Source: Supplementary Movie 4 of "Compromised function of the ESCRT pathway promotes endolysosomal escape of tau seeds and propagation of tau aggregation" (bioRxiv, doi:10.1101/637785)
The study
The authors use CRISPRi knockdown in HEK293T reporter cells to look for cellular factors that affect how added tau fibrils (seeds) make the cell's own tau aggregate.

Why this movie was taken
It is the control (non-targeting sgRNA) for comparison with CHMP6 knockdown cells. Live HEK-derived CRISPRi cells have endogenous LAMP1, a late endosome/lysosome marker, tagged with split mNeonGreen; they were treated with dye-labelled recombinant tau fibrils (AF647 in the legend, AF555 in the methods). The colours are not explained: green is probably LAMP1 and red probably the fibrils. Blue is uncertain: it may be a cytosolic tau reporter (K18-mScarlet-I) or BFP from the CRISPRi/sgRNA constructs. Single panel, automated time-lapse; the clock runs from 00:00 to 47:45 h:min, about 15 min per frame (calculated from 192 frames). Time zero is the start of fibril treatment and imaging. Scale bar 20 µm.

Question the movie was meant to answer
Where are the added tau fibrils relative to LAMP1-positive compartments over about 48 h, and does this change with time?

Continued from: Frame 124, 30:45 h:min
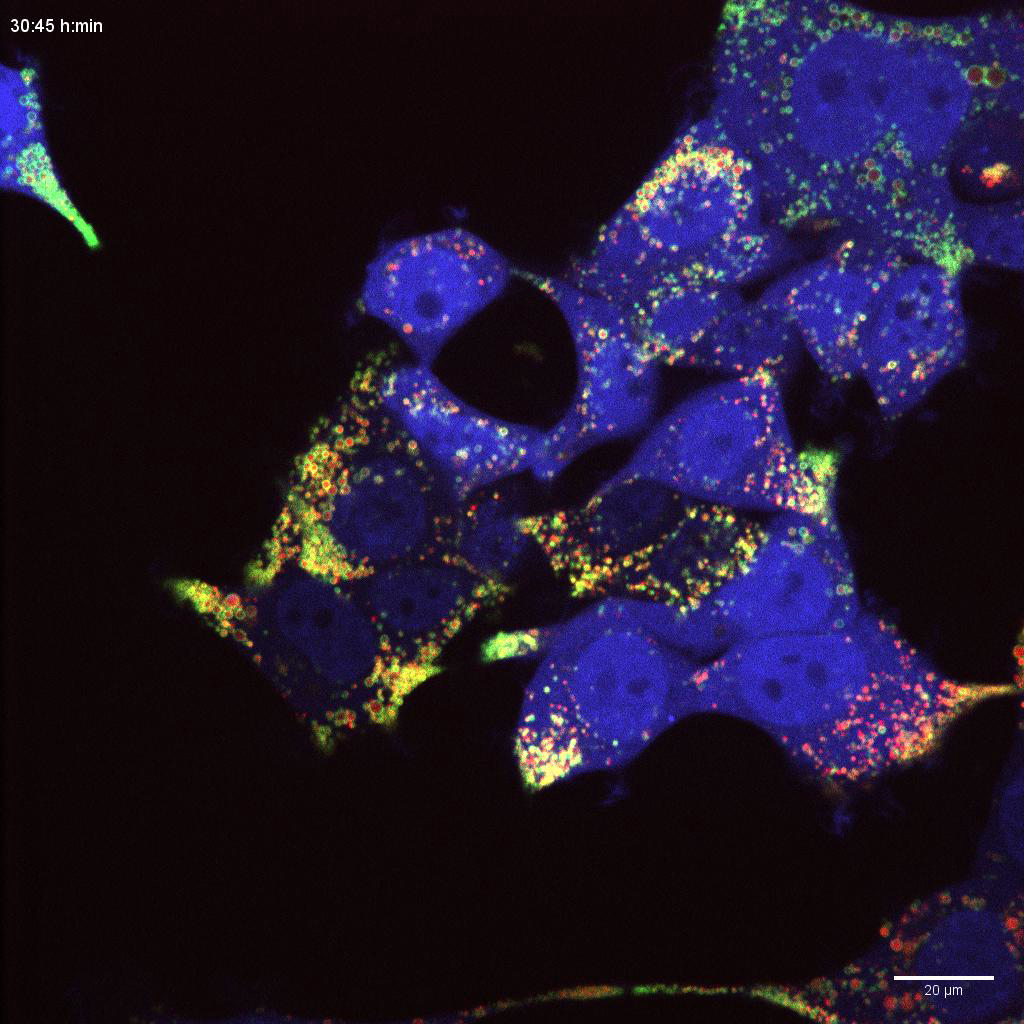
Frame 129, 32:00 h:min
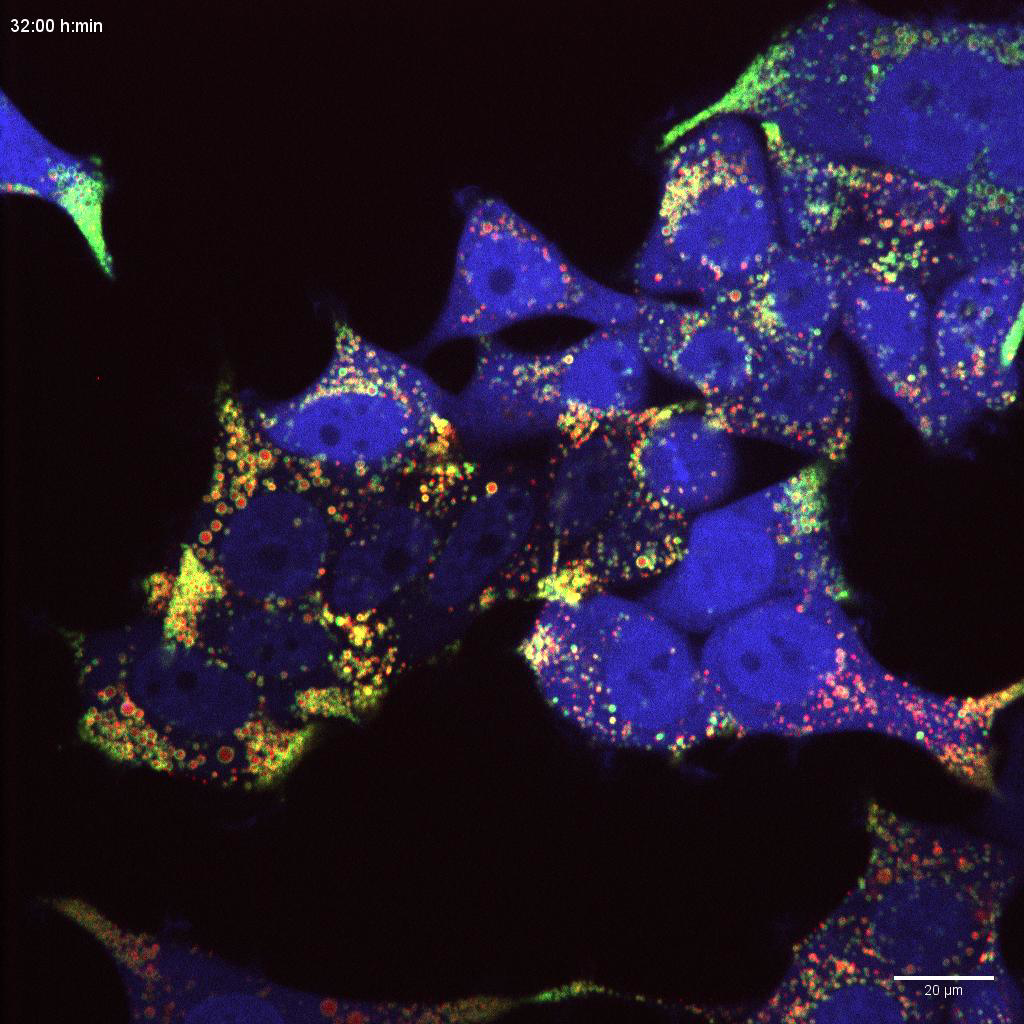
Another cell in the middle of the group has entered mitosis while fibrils remain in LAMP1-positive organelles around it. This strongly labelled cell drew in its pointed edge from 31:00 and was fully round by 31:30. A compact third-label bar appeared by 31:30 and persists, probably aligned chromosomes rather than a tau inclusion, with no division yet. The loaded puncta curving along its margin may belong partly to the weakly labelled neighbour.

Beside it, two small new nuclei lay side by side at 31:00 where the weakly labelled cell's chromosome bar had dissolved, in addition to the nuclei already present. That cell therefore very probably divided. Loaded LAMP1 puncta surround both nuclei, so both daughters appear to have kept part of the load.

Cluster movement is still fast and reversible: the lower-left cell sent loaded organelles down a long tail at 31:45 and regathered them along its lower edge by 32:00. The top cell packed fibril-poor LAMP1 organelles into a tapering protrusion. The long tether below persists, and the cell at its far end has moved into view carrying enlarged, fibril-filled organelles.

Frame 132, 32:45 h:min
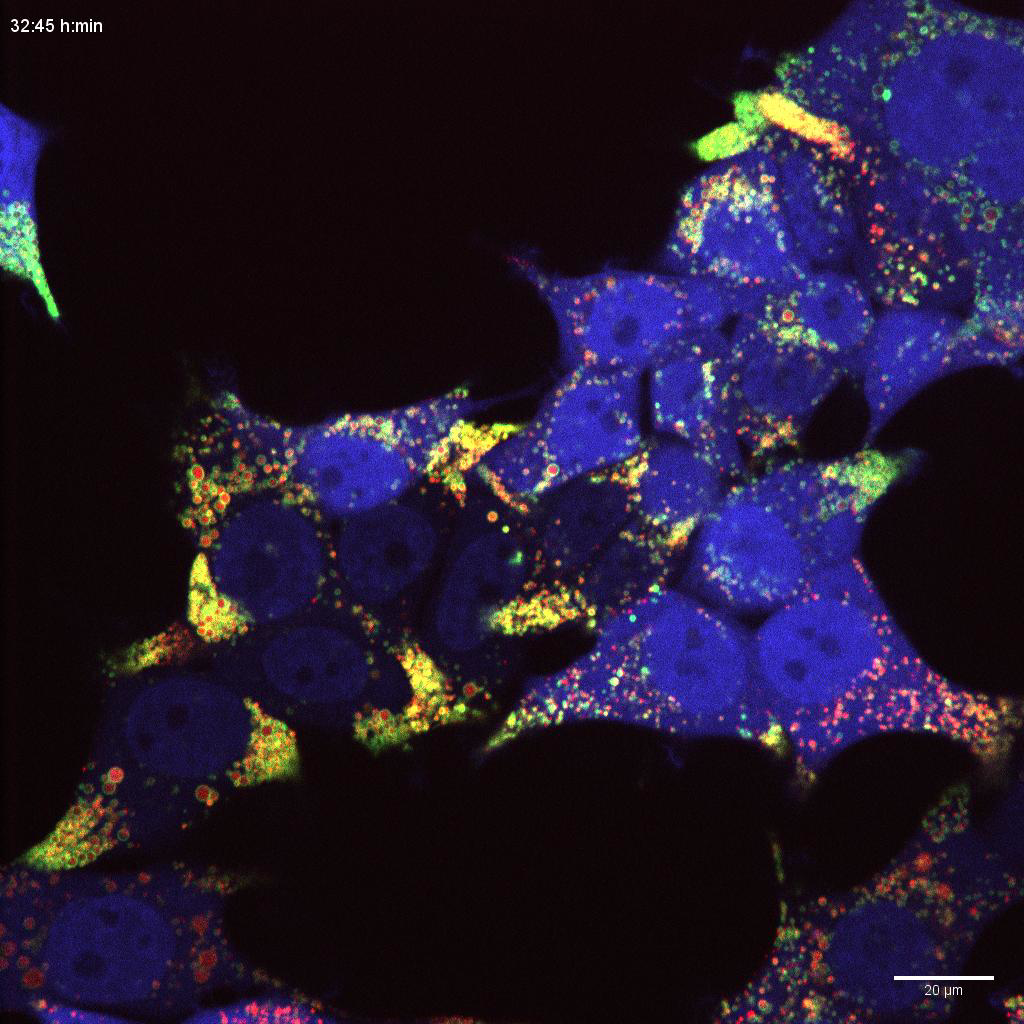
The dividing cell has left the aligned-chromosome stage, and its neighbours' fibrils remain in LAMP1-positive organelles. Its third-label bar was still present at 32:15 but gone by 32:30, leaving a smaller rounded cell with diffuse label. This supports chromatin over a stable tau inclusion, although no second daughter can be identified, so division is likely but unproven. A crescent of loaded organelles hugged its lower edge at 32:30 and had broken up by 32:45; it may belong to the weakly labelled neighbour.

The top cell's LAMP1 protrusion shortened into compact, fibril-poor clusters. Beside it, a thin loaded streak thickened from 32:15 into a dense process. The two populations touch yet keep different cargo loads, further supporting a cell border between them.

The weakly labelled cells again packed loaded organelles into corners, probably by microtubule transport together with shape change. The long tether is no longer traceable across the field; whether it broke or moved out of view is unclear.

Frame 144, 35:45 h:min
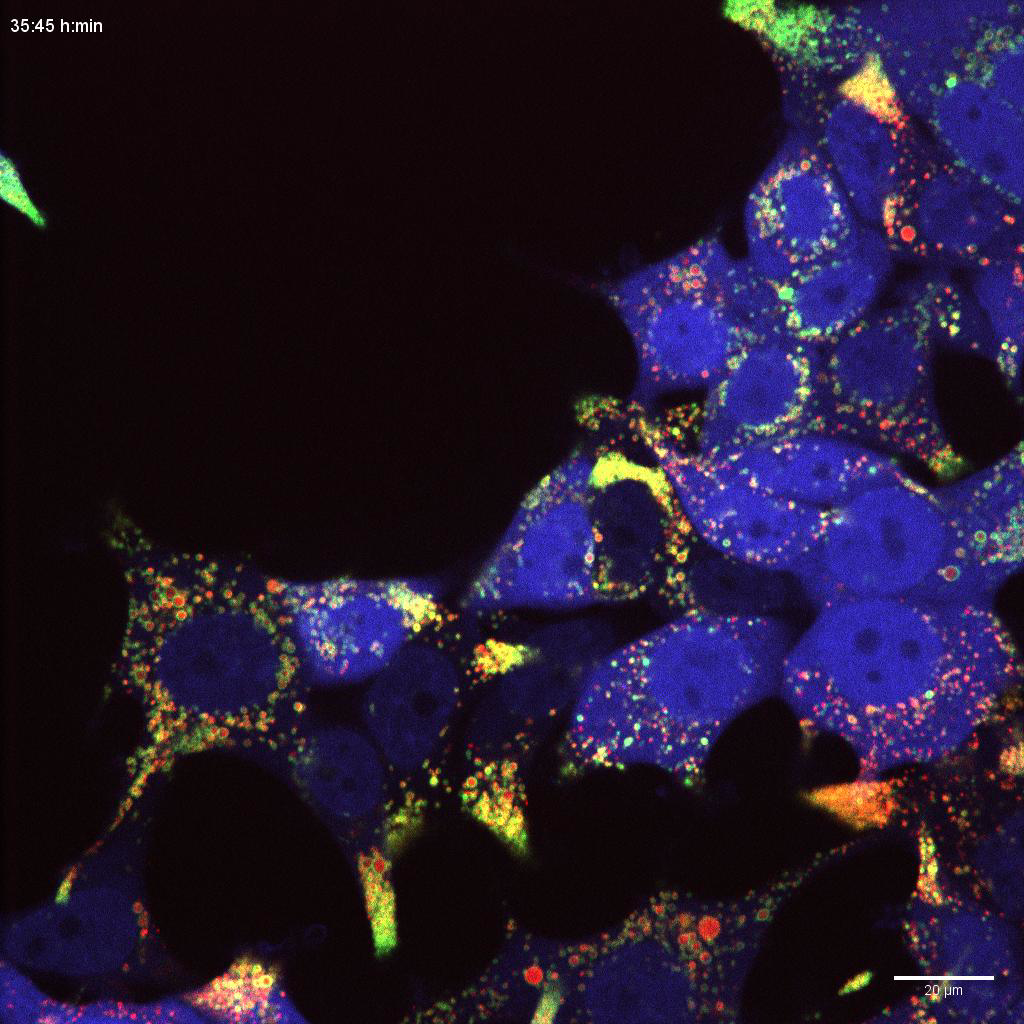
The cells still hold fibrils in LAMP1-positive organelles, but some have shifted from corner clusters to organelles around the nucleus. The leftmost weakly labelled cell lost its dense edge cluster by 33:15 and had loaded puncta around most of its nucleus by 34:45. Two small, strongly labelled cells in the upper group now show perinuclear rings. Inward dynein transport or loss of protrusions could explain this.

Other weakly labelled cells still push clusters outward: a loaded rod crossed between two strongly labelled neighbours at 33:45, shortened over one nucleus by 34:15, and gave way to a wedge between them by 34:45. A lower tail grew from 34:45 and now carries even an enlarged fibril-filled organelle.

The top cell's fibril-poor cluster and the adjacent loaded process remain distinct. In the lower cell, fibril-filled bodies reach roughly 4 µm with little visible LAMP1 rim, suggesting accumulation or fusion, although strong fibril signal could mask LAMP1. The third label shows no clear inclusions.

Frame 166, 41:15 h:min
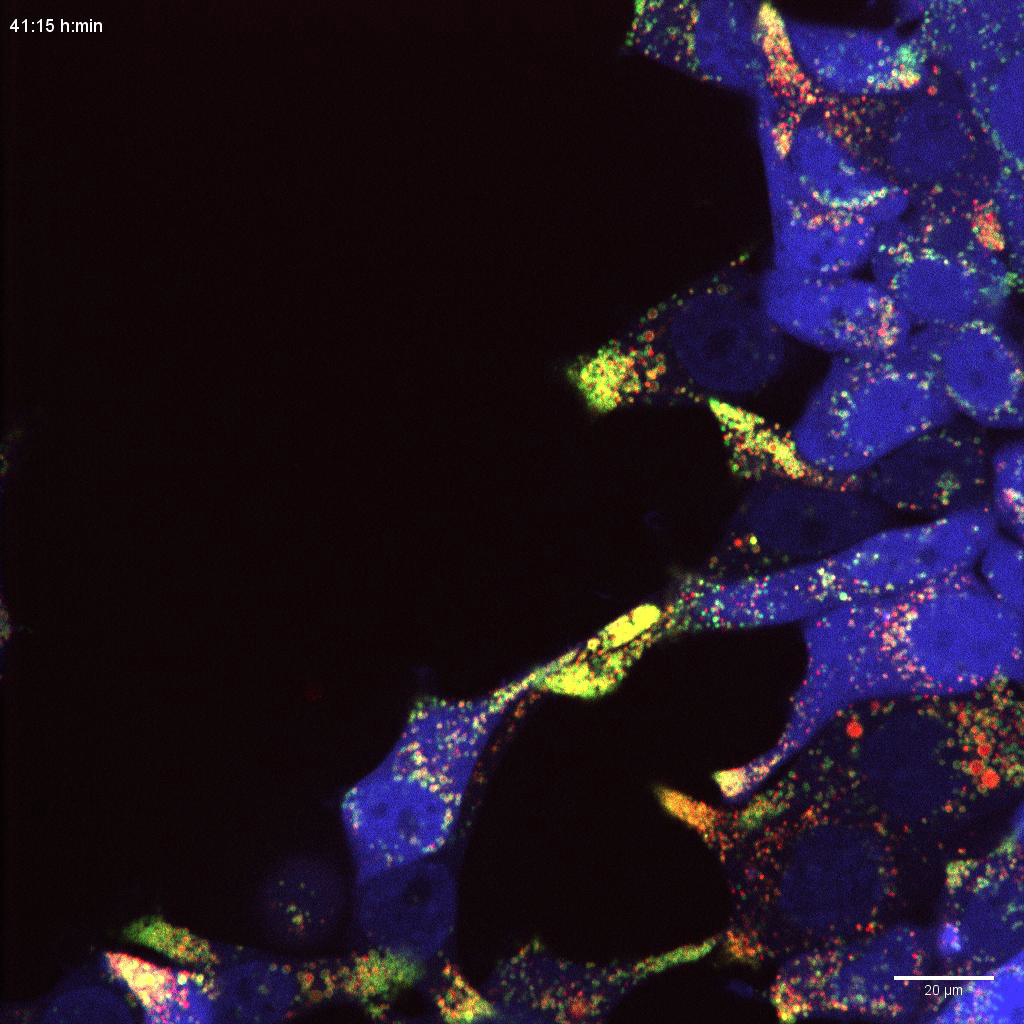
The cells still hold tau fibrils in LAMP1-positive organelles, and some clusters now stay polarised for hours. Two weakly labelled cells have kept dense, loaded clusters facing open space since 38:30, with nuclei behind. This suggests sustained outward transport into a cell front, although thin cytoplasm could also crowd organelles there. As the chain thinned into a narrow bridge, its loaded organelles packed into two bands by about 40:15, some too crowded to resolve individually.

A rounded cell in the upper group at 36:45 to 37:30 could no longer be picked out by 38:30; division is unproven. The leftmost perinuclear-loaded cell had contracted by 39:30, and a dim round body nearby may be that cell lifting out of focus, so its sparse puncta do not show degradation. Fibril bodies about 3.5 µm wide persist in lower cells.

A compact, third-label-bright patch with fibril signal, 5 to 6 µm across, has drifted in from the lower right since about 36:45. More than four hours is long for aligned chromosomes; dying-cell material is plausible, and a tau inclusion is possible but unproven.

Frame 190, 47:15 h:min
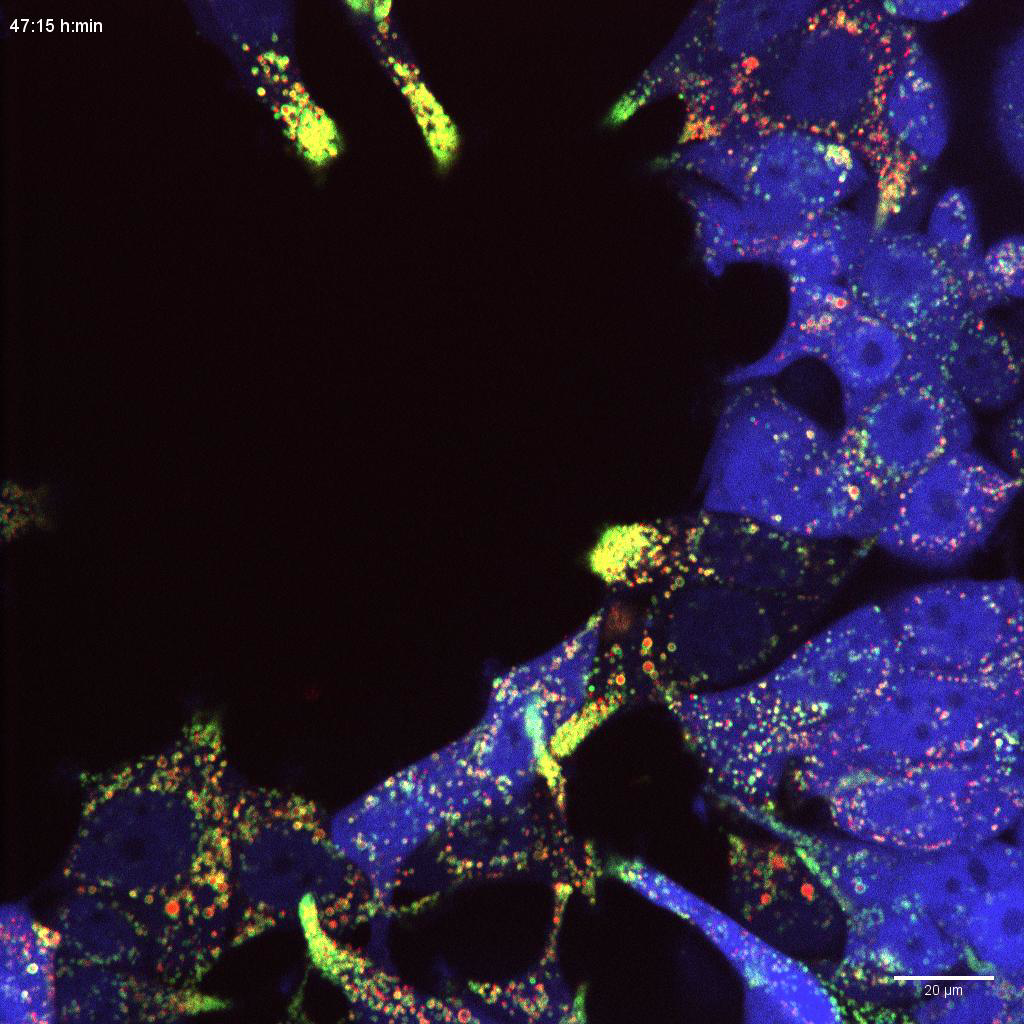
The cells still hold most visible tau fibrils in LAMP1-positive organelles after almost two days. The share of LAMP1 area carrying fibril has stayed near 55 to 63% since about 09:00, so the early loading gave way to a plateau without obvious release. Rings with fibril-filled lumens remain common, and bodies nearly 3 µm wide persist in a weakly labelled lower cell. The plateau could mean slow degradation or continuing uptake balancing it; LAMP1 overlap alone cannot exclude small leaks into the cytosol.

One polarised cell has kept its loaded cluster toward open space since 38:30; the other's thinned by 45:15. Two cells that entered from above by 47:15 extend processes with densely loaded tips, again suggesting outward transport. At lower left, organelles instead lie around the nuclei of spread cells.

Cells are still cycling: a strongly labelled cell beside the polarised pair was round at 43:30 with a bar-like third-label patch, probably aligned chromosomes. The bridge's strongly labelled cell drew in by 44:15 and was spreading again from 45:15, possibly through mitosis, though division is unproven. The compact third-label patch was still visible after 46:15, further favouring dying-cell material over mitotic chromosomes. No clear cytosolic inclusions appear.

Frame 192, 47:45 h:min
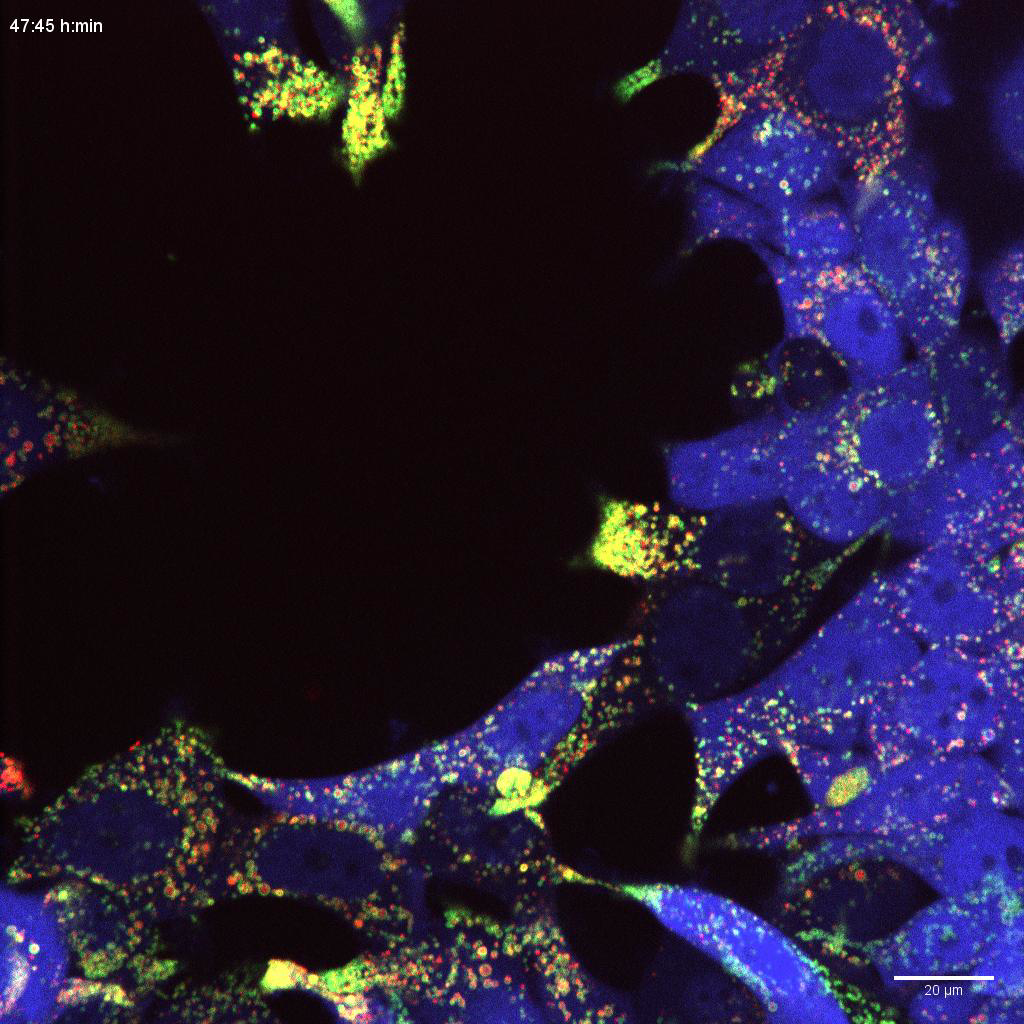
The cells end the movie with tau fibrils still largely in LAMP1-positive organelles, which they continue to redistribute quickly. The polarised cell keeps its loaded front. Behind it, a second dense cluster appeared at 47:30 and was gone by 47:45, with no diffuse fibril signal left there, so movement or a focal shift explains this better than release.

In the chain, two elongated loaded streaks gave way by 47:30 to one shorter cluster, about 7 by 15 µm, which had rounded to about 9 to 10 µm by 47:45. LAMP1 fills it rather than just rimming it, so it is probably a process tip packed with organelles, not one giant lysosome. A similar oval patch among the strongly labelled cells could be another extension in cross-section. The two top cells have drawn together, their packed tips loosening into individual fibril-filled rings.

Over 48 h, fibrils thus moved from cell margins into LAMP1-positive compartments within hours and mostly stayed there. Small leaks remain possible, and the uncertain third label, still without clear inclusions, cannot rule out seeding.

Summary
These HEK-derived cells took up tau fibrils and delivered them to LAMP1-positive late endosomes and lysosomes. At 00:00, LAMP1 marked many separate puncta and rings, while fibrils were sparse, some probably bound at cell margins. Rings enclosed fibril signal within the first hour, consistent with endocytosis, endosome maturation and fusion. The share of LAMP1 area carrying fibril rose from about 1% to 18% at 02:00 and 58% at 08:45, then stayed near 55–63% to 47:45 as cells migrated in and out of view. Fibril-filled bodies of 3–4 µm appeared in some cells, suggesting accumulation or fusion.

The compartment stayed mobile. From 04:30, cells repeatedly packed loaded organelles into tips and corners and dispersed them again, sometimes within 15 minutes, probably through microtubule transport combined with shape change. Several cells passed through mitosis with loaded organelles aboard; one was followed from a chromosome bar at 24:15 to two loaded daughters at 24:45, and another very probably divided by 31:00. The third label condensed on mitotic chromosomes and formed no clear cytosolic inclusions; its identity is uncertain, so seeded aggregation cannot be judged.

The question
The movie answers the question largely, if the marker assignment is right. From about 02:00 onward most visible fibril signal (roughly 80–98%, against about 30% expected by chance) lies on or beside LAMP1; the exact share depends on threshold. The change with time is early: organelles fill over about nine hours and then hold a plateau. The overlap is slightly lower after about 26 h (roughly 80–88%), when cells with large, weakly rimmed fibril bodies enter view. Rings with fibril-filled lumens are the strongest evidence; crowded clusters are weaker because neighbouring organelles blur together. Some fibril spots lack visible LAMP1, notably in the lower group at 16:00, and could be early endosomes or lie in poorly tagged cells. In the companion CHMP6-knockdown movie the same measure gave only about 35–67% between 03:30 and 32:45, although that is one field each and LAMP1 brightness differs. A single plane cannot detect small cytosolic leaks or separate retention from continuing uptake.

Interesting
1. Some cells hold LAMP1-rich but fibril-poor clusters beside loaded neighbours (16:00, 24:15, 32:00). They could differ in uptake, degradation or LAMP1 tagging, or keep organelles that rarely meet incoming cargo. The difference is clear, its cause is not. Per-cell measurements of surface fibrils, a dextran pulse and Magic Red cathepsin activity would separate these.

2. Weakly third-labelled cells often carry the densest, most reversible peripheral clusters. They may differ in physiology or construct expression, though weak label also makes clusters easier to see. I am moderately confident of the clustering, less of the association. Arl8 and SKIP link lysosomes to kinesin-1 in other cells [PMC3240744], so sorting cells by label, then depolymerising microtubules or depleting ARL8 or kinesin-1, would test both.

3. Division passes fibril-loaded organelles to both daughters (24:15–25:15, and probably 30:30–31:00), so proliferation could dilute each cell's load, yet the loaded share stays flat after 09:00. Uptake may therefore keep pace with growth. Inheritance is well supported; equal sharing is untested. Three-dimensional imaging of many divisions after fibril washout would measure partitioning and dilution.

